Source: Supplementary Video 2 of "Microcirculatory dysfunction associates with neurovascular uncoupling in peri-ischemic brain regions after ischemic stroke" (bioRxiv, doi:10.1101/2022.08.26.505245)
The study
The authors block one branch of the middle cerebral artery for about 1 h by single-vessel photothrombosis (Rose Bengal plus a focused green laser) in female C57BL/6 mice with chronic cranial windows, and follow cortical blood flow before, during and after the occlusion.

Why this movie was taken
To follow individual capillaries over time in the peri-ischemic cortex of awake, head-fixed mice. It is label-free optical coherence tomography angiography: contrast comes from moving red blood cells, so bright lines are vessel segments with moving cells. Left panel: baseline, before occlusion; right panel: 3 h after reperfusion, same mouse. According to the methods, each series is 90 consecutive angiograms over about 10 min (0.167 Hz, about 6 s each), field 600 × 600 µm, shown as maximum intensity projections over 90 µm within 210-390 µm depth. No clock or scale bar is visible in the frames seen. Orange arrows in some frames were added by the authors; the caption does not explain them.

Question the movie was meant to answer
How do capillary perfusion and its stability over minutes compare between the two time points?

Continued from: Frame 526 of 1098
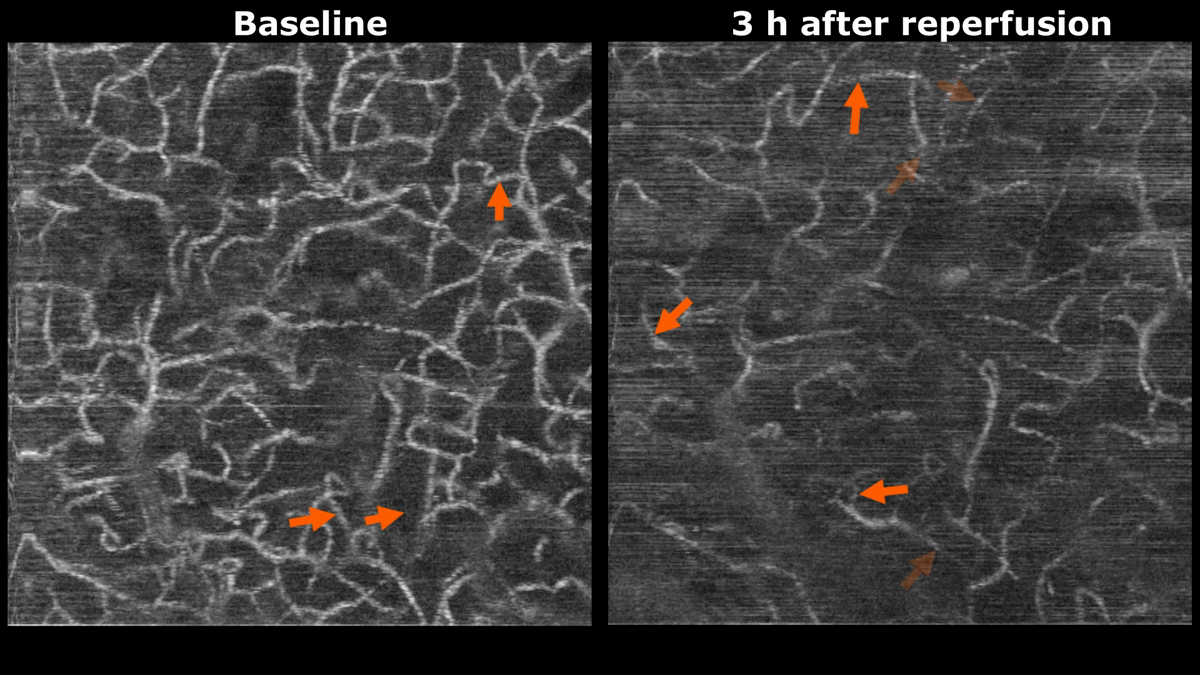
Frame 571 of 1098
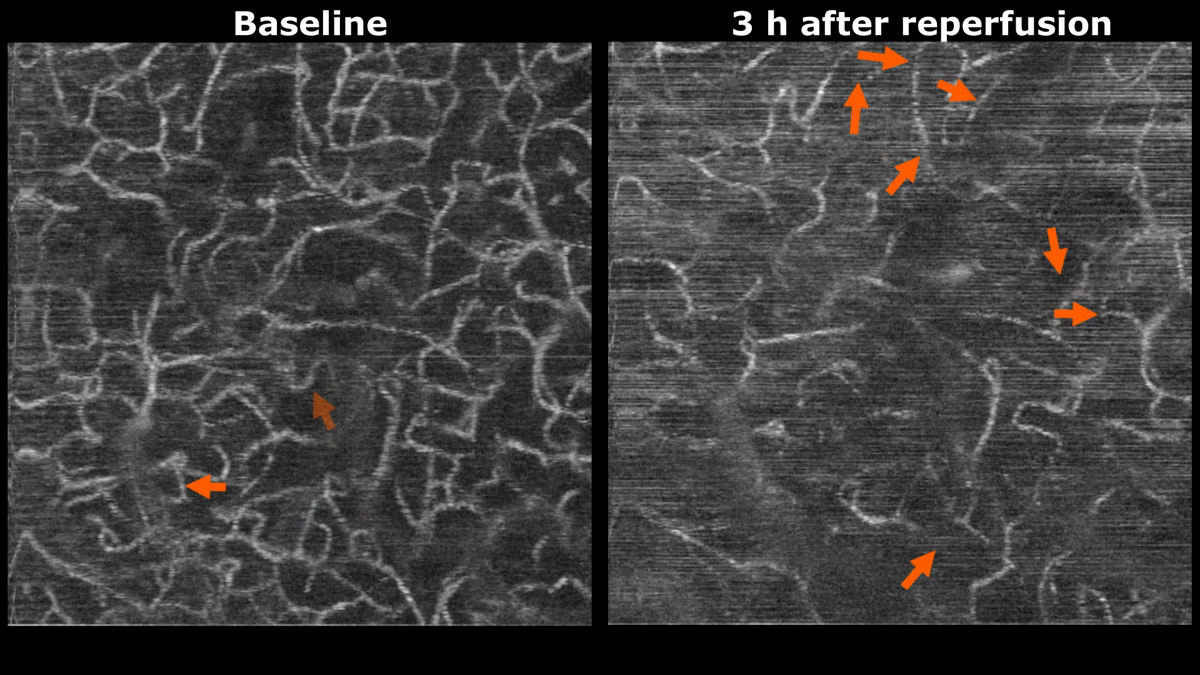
Red-cell flow in the reperfused bed breaks at several separate links, so the routes that had just reopened do not all last. The arch is still filled in the first angiogram, then empties within about one step, probably 6 s. It remains dark while the vertical capillary dims and then fills again. Lower down, the link to the branched vessel becomes continuous and then breaks, leaving flow on both sides of the gap. Perfused stumps on either side suggest a local plug, or cells taking other exits, rather than lost supply to the whole route.

Beside the forked trunk, the side branch loses its continuation to the hooked capillary, while the bent branch's upper link from higher on the trunk becomes patchily visible; the long oblique capillary that shares this origin is dark again. The zigzag now connects more fully to the curve above, supporting flow in series there. Rerouting is plausible, but strong motion bands crossed this area midway, so exact order is uncertain.

At baseline, one previously marked lower capillary appears to regain flow, fitting a brief stall, and the mesh stays well connected.

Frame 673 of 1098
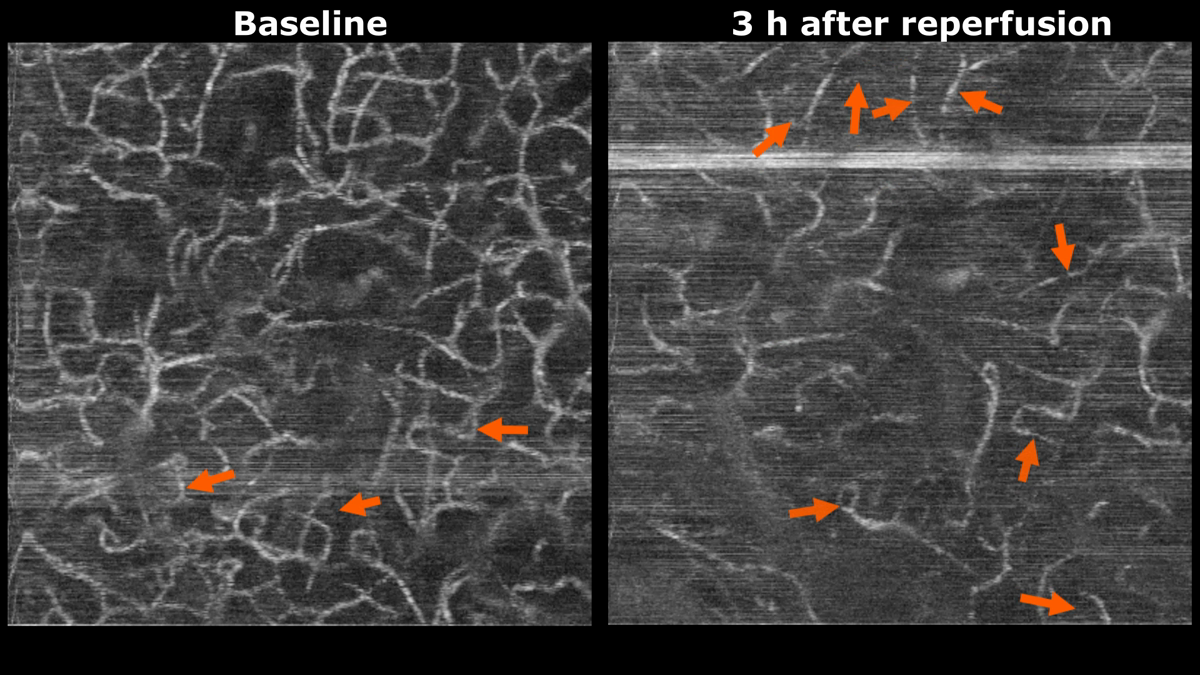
Red cells abandon the zigzag path beside the loop-topped capillary and later return, so a route that had just carried flow in series with the curve above fails reversibly. The zigzag's link to the curve is dark and its course patchy for probably 15-20 s, then it refills, while parts of the curve still carry cells. A transient plug within the zigzag, or very few cells entering it, would explain this.

The arch bridges to the vertical capillary only briefly, and the vertical capillary ends with a gap. The long oblique capillary refills at the start and still connects toward the trunk at the end; a strong motion band crosses it once in between, so no stall can be read there. The slanted capillary loses its lower bend as the link to the lower branched vessel becomes continuous again; gains still offset losses.

Beside the branching vessel at left, the horizontal capillary keeps its flow, while a thin side branch just below it vanishes and returns within a step or two. Bright bands hide some crossings, but not the zigzag.

At baseline, the marked sites shift within a largely perfused mesh.

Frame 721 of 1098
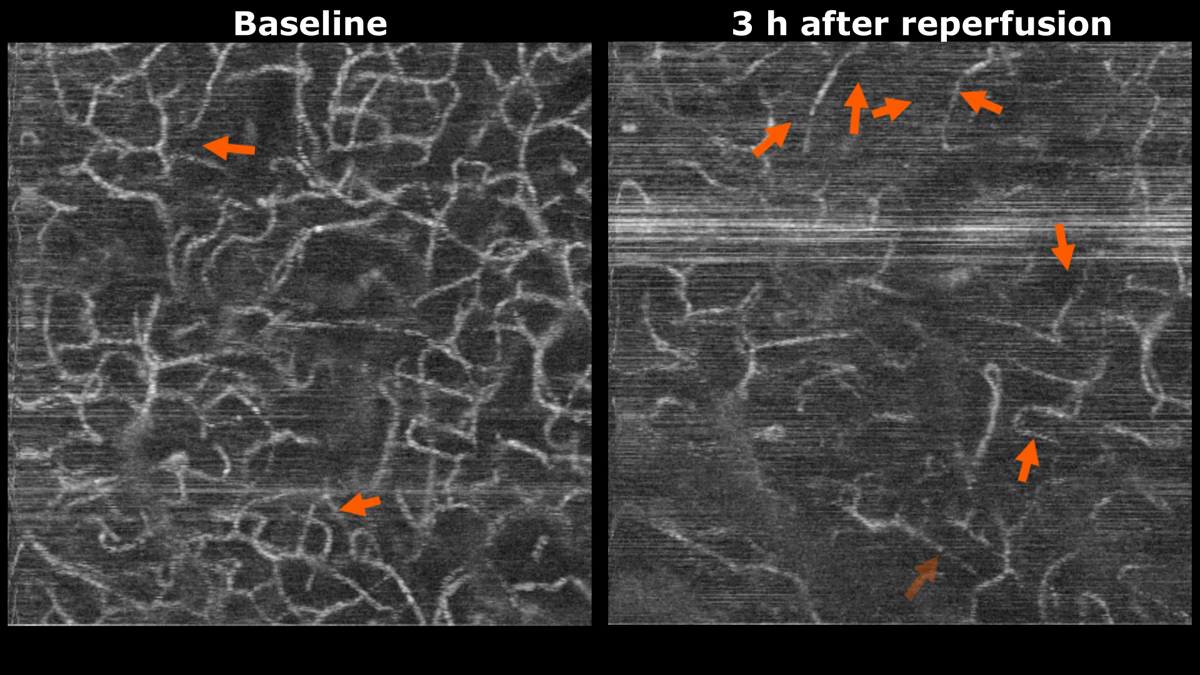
The vertical capillary near the top of the reperfused bed now stalls, although it had usually kept its flow while the arch failed. Its red cells vanish within one step, probably about 6 s, and stay undetected in three successive angiograms. The slanted capillary nearby keeps its flow, regains its lower bend and then loses it again, and the motion band lies elsewhere, so a local plug or loss of cell supply to the vertical capillary is likelier than lost sensitivity. Having more than one connection evidently does not protect it.

The loop-topped capillary, so far the steadiest here, also loses its lower end in the last angiogram as the link to the lower branched vessel becomes faint. The zigzag loses its lower bend in a single angiogram and regains it in the next. The long oblique capillary carries cells for two angiograms and then empties in the last; the band hides only its trunk end, so the dark inner length is a real loss. Losses and gains thus still coexist.

At baseline, marked sites come and go within a nearly complete mesh.

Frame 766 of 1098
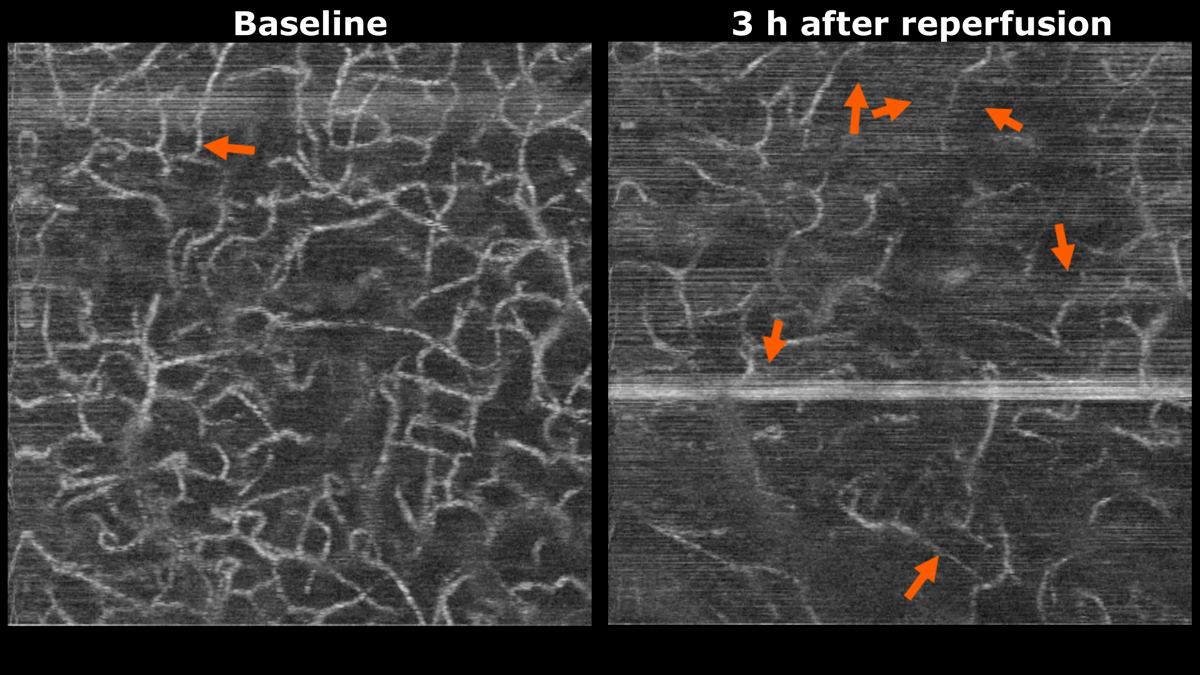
Red cells rebuild the bent branch's own link to the trunk, then lose it almost at once, while the long oblique capillary that shares this origin carries none. Flow climbs from the branch over successive angiograms until it reaches the trunk, then within one step, probably about 6 s, remains only near the branch. The link was passable moments earlier and the motion band lies elsewhere, so a newly lodged cell or a sudden lack of entering cells is likelier than fixed closure. The long oblique capillary stays empty even when cells arrive at the junction beside it, which points to a block within that capillary, or too low a pressure drop along it to draw cells in.

The vertical capillary and the arch also stay dark, so stalls here can last well beyond one angiogram. The thin side branch beside the branching vessel at left fades. The loop-topped capillary regains its lower end, which makes that earlier loss brief. Gains and failures remain local; a band hides where the zigzag meets the curve.

At baseline, one marked capillary appears to fill further toward its junction and another is no longer flagged, fitting brief stalls in a well-connected mesh.

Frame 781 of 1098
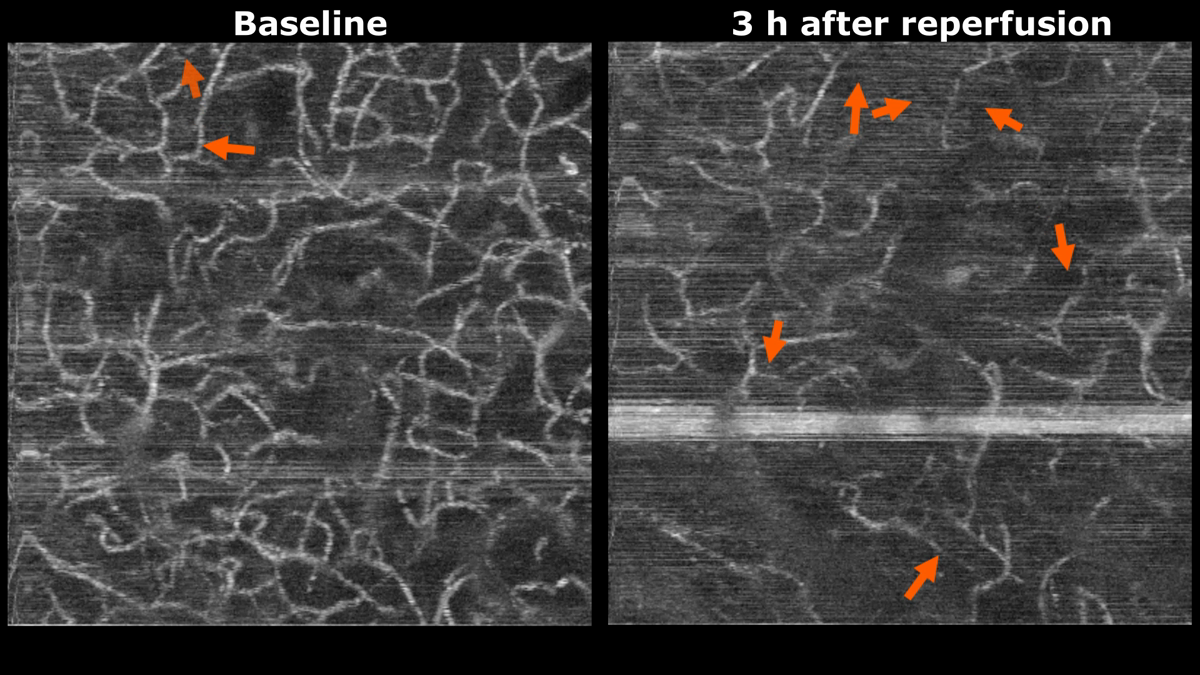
Red cells reappear in a U-shaped capillary just beyond the vertical one near the top of the reperfused bed, while the vertical capillary and the arch both stay dark. Flow that was only faintly traceable now runs down the U's nearer arm and into a short foot at its base, within a single new angiogram (probably about 6 s). The U therefore has a supply that does not depend on the stalled vertical capillary, whose own stall has now lasted probably about 40 s.

The bent branch also partly refills. Cells extend further up from it without clearly rejoining the trunk, while its other arm becomes patchier and the long oblique capillary stays empty. That fits cells being redistributed at the branch point as resistance changes, but sparse cells at low pressure could look the same. The motion band has moved down, so the fuller junction beside the loop-topped capillary was probably hidden rather than restarted.

At baseline, a second site is now marked near the top, but the surrounding mesh stays perfused.

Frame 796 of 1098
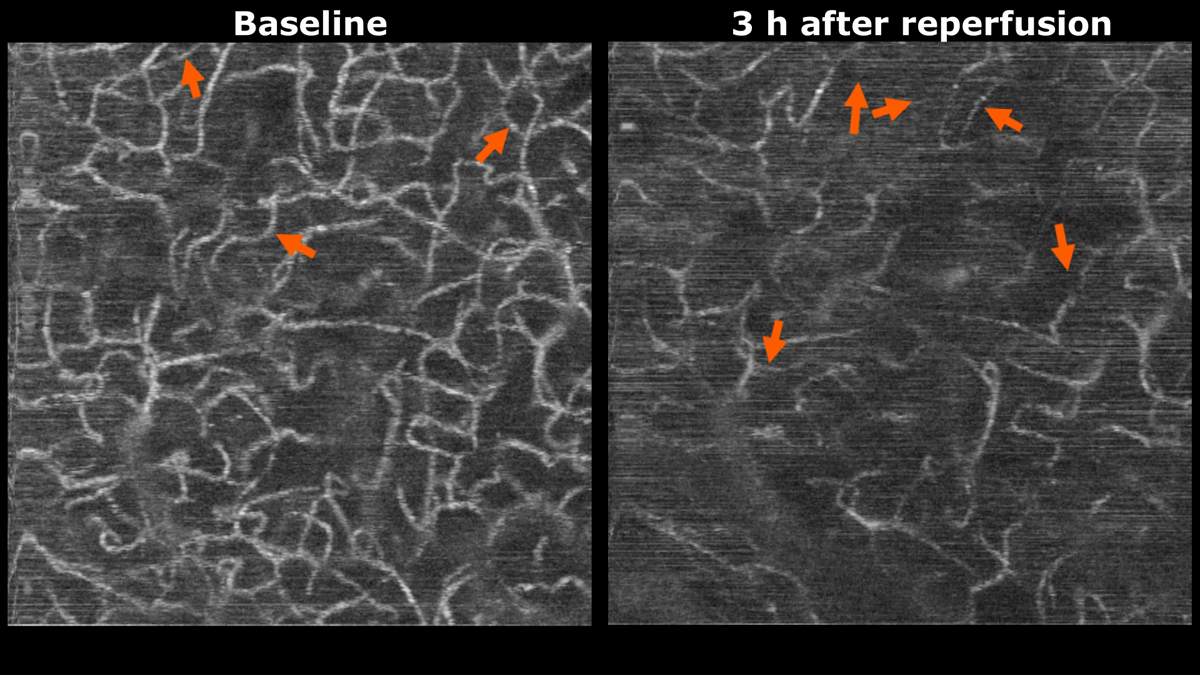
Red cells re-enter several routes of the reperfused bed within a single new angiogram, probably about 6 s, while at least one other link fails. Beyond the still-dark vertical capillary near the top, a beaded line of flow appears in the U's far arm and runs down to its foot. The beads suggest a few, well-spaced cells in a tube that was open but previously empty or plugged. The arch stays dark.

The bent branch's upper link again reaches toward the trunk, and the branch's other arm fills at the same time. This weakens my suggestion that these arms exchange flow, and fits better with a rise in supply to both, or a plug releasing upstream of their junction. The long oblique capillary beside them stays empty, so its own stall persists even as cells pass its origin.

Lower down, the oblique link to the branched vessel becomes continuous as the connection from the loop-topped capillary breaks, so that vessel may have switched inlets. The motion band has cleared, so the zigzag, now visible there, may not have restarted.

At baseline, the marked sites shift within a nearly complete mesh.

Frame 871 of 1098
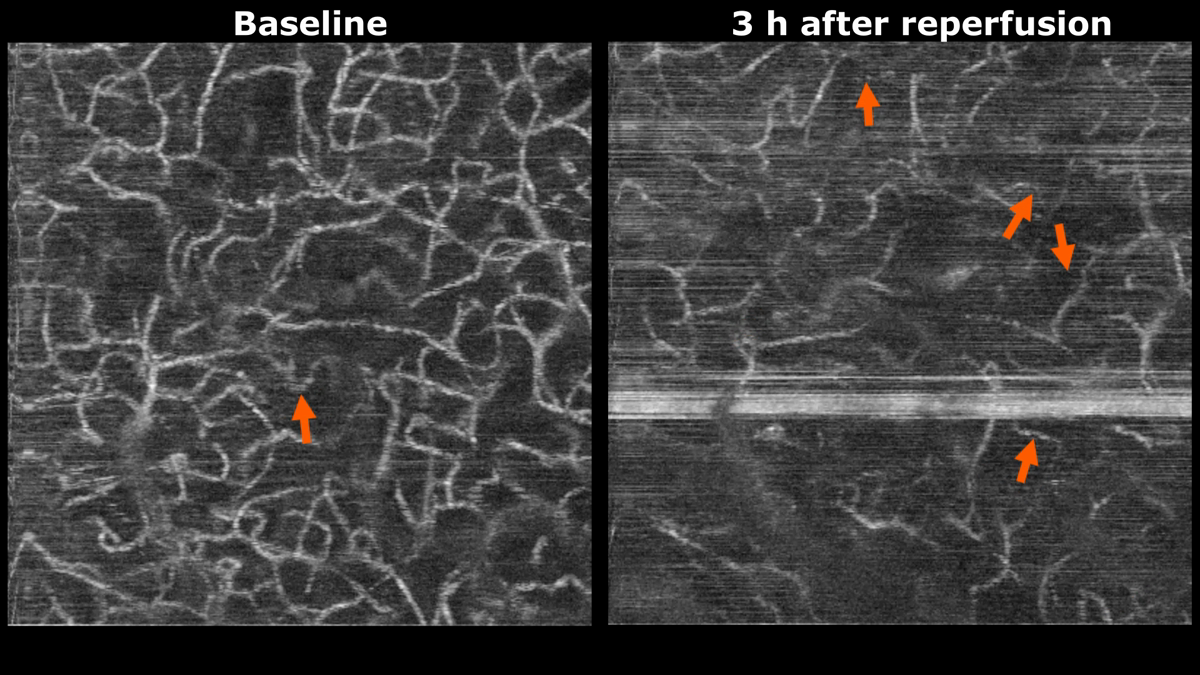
Red cells refill the arch and the vertical capillary near the top of the reperfused bed together, ending a stall of the vertical capillary that lasted probably about 48 s. Flow runs from the slanted capillary across to the vertical one for several angiograms, probably about 20 s. The arch then empties while the vertical capillary still carries cells, so they can share a current, yet the vertical one has another connection. As it refills, the lower turn of the neighbouring U fades, which could be cells taking the reopened route, or simply sparse traffic.

The bent branch's upper link shortens and then extends back toward the trunk, but the long oblique capillary beside it stays empty throughout. Reopening is therefore local: one long stall ends while another, equally long, continues. Beside the branching vessel at left, the horizontal capillary stays perfused, while the oblique link to the lower branched vessel becomes patchy. A strong motion band hides much of the loop-topped capillary and its junction with the zigzag.

At baseline, one newly marked site replaces the others in a well-perfused mesh.

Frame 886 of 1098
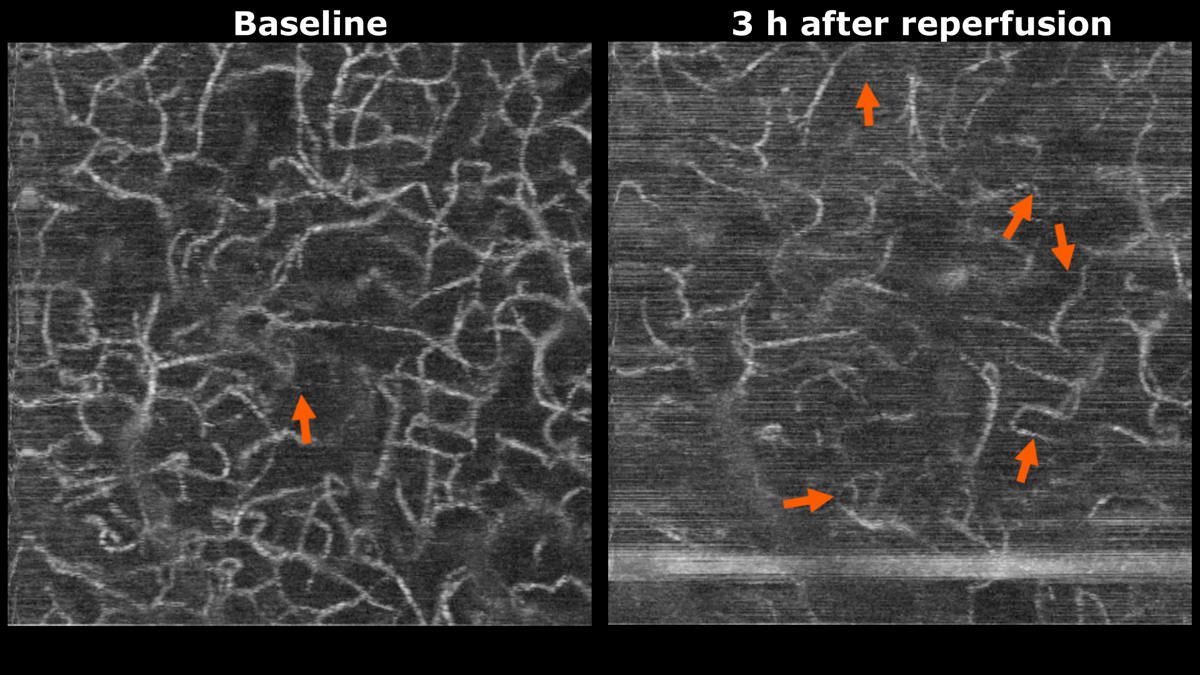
Red cells change their access to the lower branched vessel within a single new angiogram, probably about 6 s. The oblique link becomes continuous down to that vessel, while its upper fork nearly vanishes. A release in one feeder and a stall in the other would explain this, as would a shift in local pressure; the motion band now covers the vessel's lower part, so its total flow cannot be judged.

Near the top, both arms of the U beside the vertical capillary carry cells although that capillary is perfused. This weakens my suggestion that cells left the U for the reopened route. The arch stays dark and the slanted capillary's lower bend fades. The bent branch is clear almost to the trunk, but the long oblique capillary is still empty, after probably more than a minute. The zigzag was probably only hidden, so its appearance is not evidence of restarted flow.

At baseline, the marked capillary loses signal while its neighbours stay perfused, consistent with an isolated stall.

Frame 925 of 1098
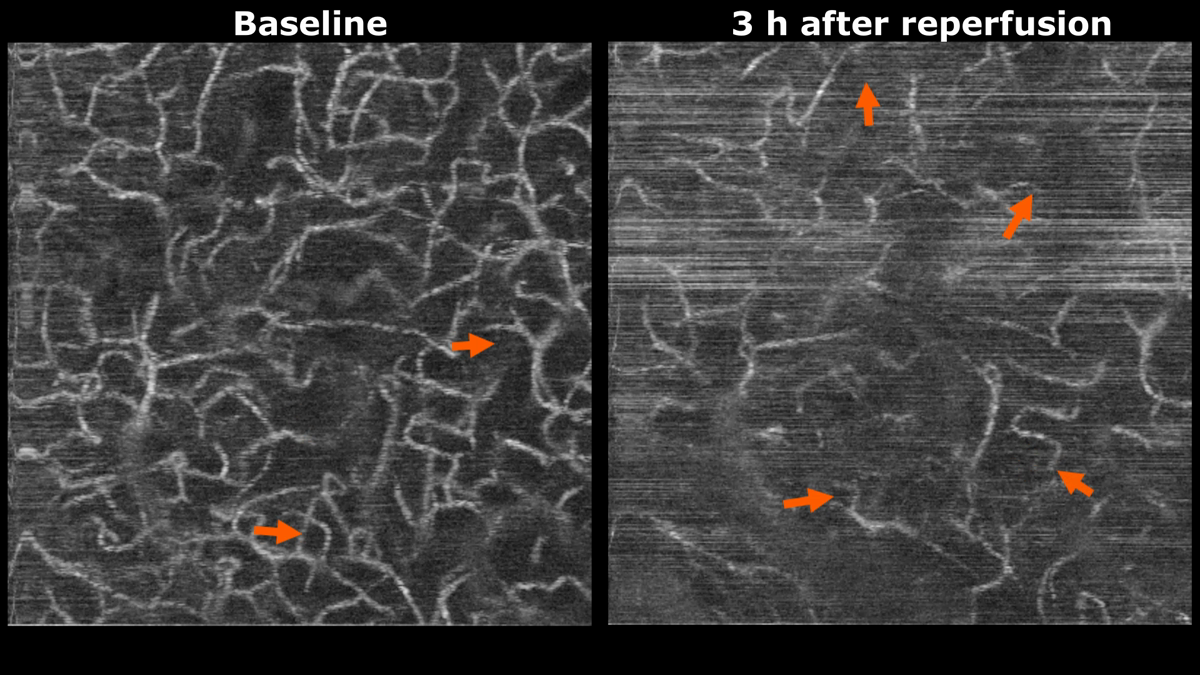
Red cells return to the long oblique capillary, ending a stall of probably about 70 s, by far its longest so far. Within one new angiogram (probably about 6 s) flow runs from the trunk along its length, past the bent branch, as that branch's upper link fades. A tube silent for so long was still open to red cells, so the block was not a permanent clot; a motion band then hides part of the outcome.

In the zigzag beside the loop-topped capillary, the lower bend empties while its upper part still joins the curve. In the next distinct view, the bend refills and flow continues into a newly visible tail, but the link to the curve is dark. My earlier reading of flow in series therefore holds only at times: the zigzag must have another connection, probably below. A plug releasing in the tail while another lodges in the link would explain this, as would sparse cells being diverted.

The arch opens to the vertical capillary, then empties again. The lower branched vessel was only uncovered, so its fuller flow is not recovery. At baseline, marked sites change in a mesh that stays nearly continuous.

